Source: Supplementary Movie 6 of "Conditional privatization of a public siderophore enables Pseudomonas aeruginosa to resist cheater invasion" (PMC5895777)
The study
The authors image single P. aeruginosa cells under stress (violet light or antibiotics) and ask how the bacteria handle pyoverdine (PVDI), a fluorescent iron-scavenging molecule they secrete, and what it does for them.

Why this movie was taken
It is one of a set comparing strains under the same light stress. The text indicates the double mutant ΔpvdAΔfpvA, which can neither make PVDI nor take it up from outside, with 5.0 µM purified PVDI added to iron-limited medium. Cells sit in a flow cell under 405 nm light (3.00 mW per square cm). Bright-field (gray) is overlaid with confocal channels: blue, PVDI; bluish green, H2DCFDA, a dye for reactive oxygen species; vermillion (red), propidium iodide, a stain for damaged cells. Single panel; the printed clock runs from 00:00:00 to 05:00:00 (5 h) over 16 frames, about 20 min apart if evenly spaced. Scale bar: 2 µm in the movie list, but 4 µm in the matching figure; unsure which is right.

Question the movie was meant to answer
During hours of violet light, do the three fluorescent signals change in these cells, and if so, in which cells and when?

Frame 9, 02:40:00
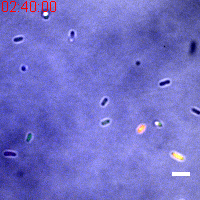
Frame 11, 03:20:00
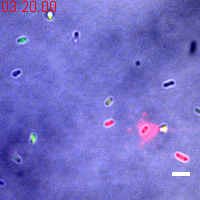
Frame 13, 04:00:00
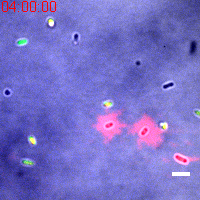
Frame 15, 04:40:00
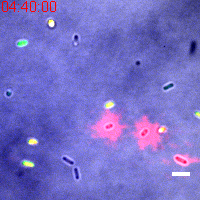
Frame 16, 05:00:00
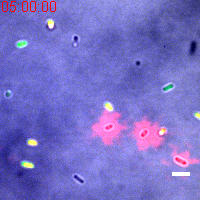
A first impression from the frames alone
Leaky rods die in two steps: H2DCFDA signal disappears, then propidium iodide surges far above its first level. Seen: the lower-right and lower central rods are double-stained, lose H2DCFDA by 03:00 and 03:20, and only afterwards become extremely bright in propidium iodide (about 03:40-05:00 and 03:40). The short rod loses H2DCFDA and surges within one interval, by 03:00, over an hour after its first strong staining at 01:40. Rod outlines persist. Known: propidium iodide brightens on binding nucleic acid, and oxidised H2DCFDA can leak from damaged cells. Inference: a first, limited leak is followed by a distinct second event, such as wider inner-membrane failure, nucleoid unfolding, loss of DNA-bound proteins or late autolysin activity. If so, a single propidium iodide threshold would merge two states. Quenching of H2DCFDA by propidium iodide remains possible, but in two rods the loss precedes the surge.

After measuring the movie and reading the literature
Dying bacteria lose one dye, then redden massively
In one movie, three light-stressed Pseudomonas rods lost their green stress dye and became far brighter with a red DNA dye than other stained cells; in two of the three the great brightening came after the green was gone, although much of the early red pattern around them is probably made by the microscope.

Three of about nine red-stained bodies in this movie lose green H2DCFDA signal within one 20 min interval and become extremely bright in propidium iodide. The short and long rods lose green by 03:00, the central rod by 03:20. Other rods gain green in the same frames, so the loss belongs to those cells. Fig. 2a, whose bottom row matches a late time of this field, shows the same end state in separate channels: very faint green, extremely bright red.

The claimed order needed care. Red inside the rods reaches the display limit early, and in the central rod it does so in the interval of green loss. The movie cannot directly show a later surge there. What visibly grows is red around the rods. Its early jets and spots share a fixed orientation between rods (r = 0.68; at most 0.38 after rotation), probably ghosts and streaks of microscope and camera. The late stars do not match between rods (r = 0.00) and may contain released, stained DNA. Neither origin was tested.

The early ghosts are not clipped, so they can report brightness. In the central rod they are at noise with green already gone, then about 60 grey levels one frame later. In the long rod the left ghost climbs from noise to 61 over 80 min after green loss, though its other two stay weaker. In the short rod loss and surge share one interval. Two clipped, double-stained neighbours show no comparable ghosts. So order is supported in 2 of 3 rods. The measure is uncalibrated, and hidden weak ghosts could disguise a smooth rise.

Quenching is unlikely but not excluded, because clipping hides red at the moment of loss. One of about eight stained rods in Movie 4 loses green with no red growth outside it, in the last frame; the full sequence repeats in 0 of 3 movies opened.

The best reading is staged envelope failure: partial leak, escape of the small dye, then far greater DNA staining. Whether a separate last event exists is open: the central rod looks abrupt, the long rod gradual. Nothing here tests nucleoid opening or autolysins. Outlines persist, unlike round-cell explosive lysis.

The source paper counts cells against one threshold, and I found no such sequence described in what I read. Dye loss with propidium iodide entry is known in other bacteria. The delayed further rise, in two rods, is what remains new: a modest lead for the raw channels.

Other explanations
1. One continuous PI uptake, stepped only by display clipping. For: interior clips early; long rod climbs over 80 min; proxy uncalibrated. Against: central-rod satellites go from 4 to 61 in 20 min after interior red had clipped. About 30%.
2. Quenching of green by PI. For: coincident in the short rod; in the central rod PI rises to the clip as green falls; clipping hides PI at the moment of loss, also in Movie 4. Against: green gone while satellites are at noise in 2 of 3 rods; other clipped double-stained rods keep green; Movie 4 rod has no rim or satellite growth. About 10%.
3. Focus, bleaching or dropout. Against: neighbours gain green in the same frames. Under 3%.
4. Display or optical artefact makes the whole surge. For: early copies and streak share a fixed orientation. Against: needs an unusually bright red source, and the paper's separate PI panel shows it. About 5% as a full explanation.
5. Stable star clouds are PI-stained extracellular DNA. For: irregular, growing, not matched between rods late (r = 0.00), graded in Fig. 2a. Against: early jets and spots share a pattern; no DNase or second dye. If DNA, the satellite proxy from the frame after onset is contaminated by it. About 60% that some DNA is released; compatible with the main reading.

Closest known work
Nearest, PMC5007472 (opened in passages): PI plus esterase-dye time-lapse in single bacteria. C. glutamicum with injured walls lose calcein as PI enters; PI reaches a high plateau; ghost cells that keep their shape lose PI and calcein; extracellular DNA from lysed E. coli stains red. Same: loss of a small retained dye linked to PI entry, intact outlines. Left as new: P. aeruginosa under violet light, and a much larger PI rise following dye loss in 2 of 3 rods.

PMC4834629 (opened in passages): P. aeruginosa explosive lysis releases DNA, and imaging light increases it. Differs: 150 events all through round cells; the 3 rods here keep outlines.

PMC8131026 (opened in passages): holins in the same rod-to-round lysis.

PMC13628624 (opened in passages): single-cell PI traces in photodynamic treatment of E. coli and S. aureus, fitted as one sigmoid.

PMC8005082 (opened in passages): 405 nm light gives PI uptake in P. fluorescens without rapid lysis, and suggests later decay of dead cells causes leakage.

Abstract openings only: PMC5509375, oxidation before cytoplasmic-membrane permeabilisation under LL-37; PMC6482146, extracellular nucleic acid confounds PI staining.

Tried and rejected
First measurement used coordinates not corrected for the title strip; discarded, redone with tracked rods. Reading red jets and stars simply as DNA plumes was dropped after directional extents and the rotation-controlled comparison showed a shared early pattern; the opposite claim, that the late stars are only a fixed instrument pattern, was also dropped because late shapes do not match (r = 0.13 and 0.00). Clipped interior red was rejected as a surge measure; rim profiles and satellites replaced it. The top cell's 'up' satellite was voided (printed clock). One search on spinning-disk crosstalk gave no paper that I opened, so naming the optical cause is inference.

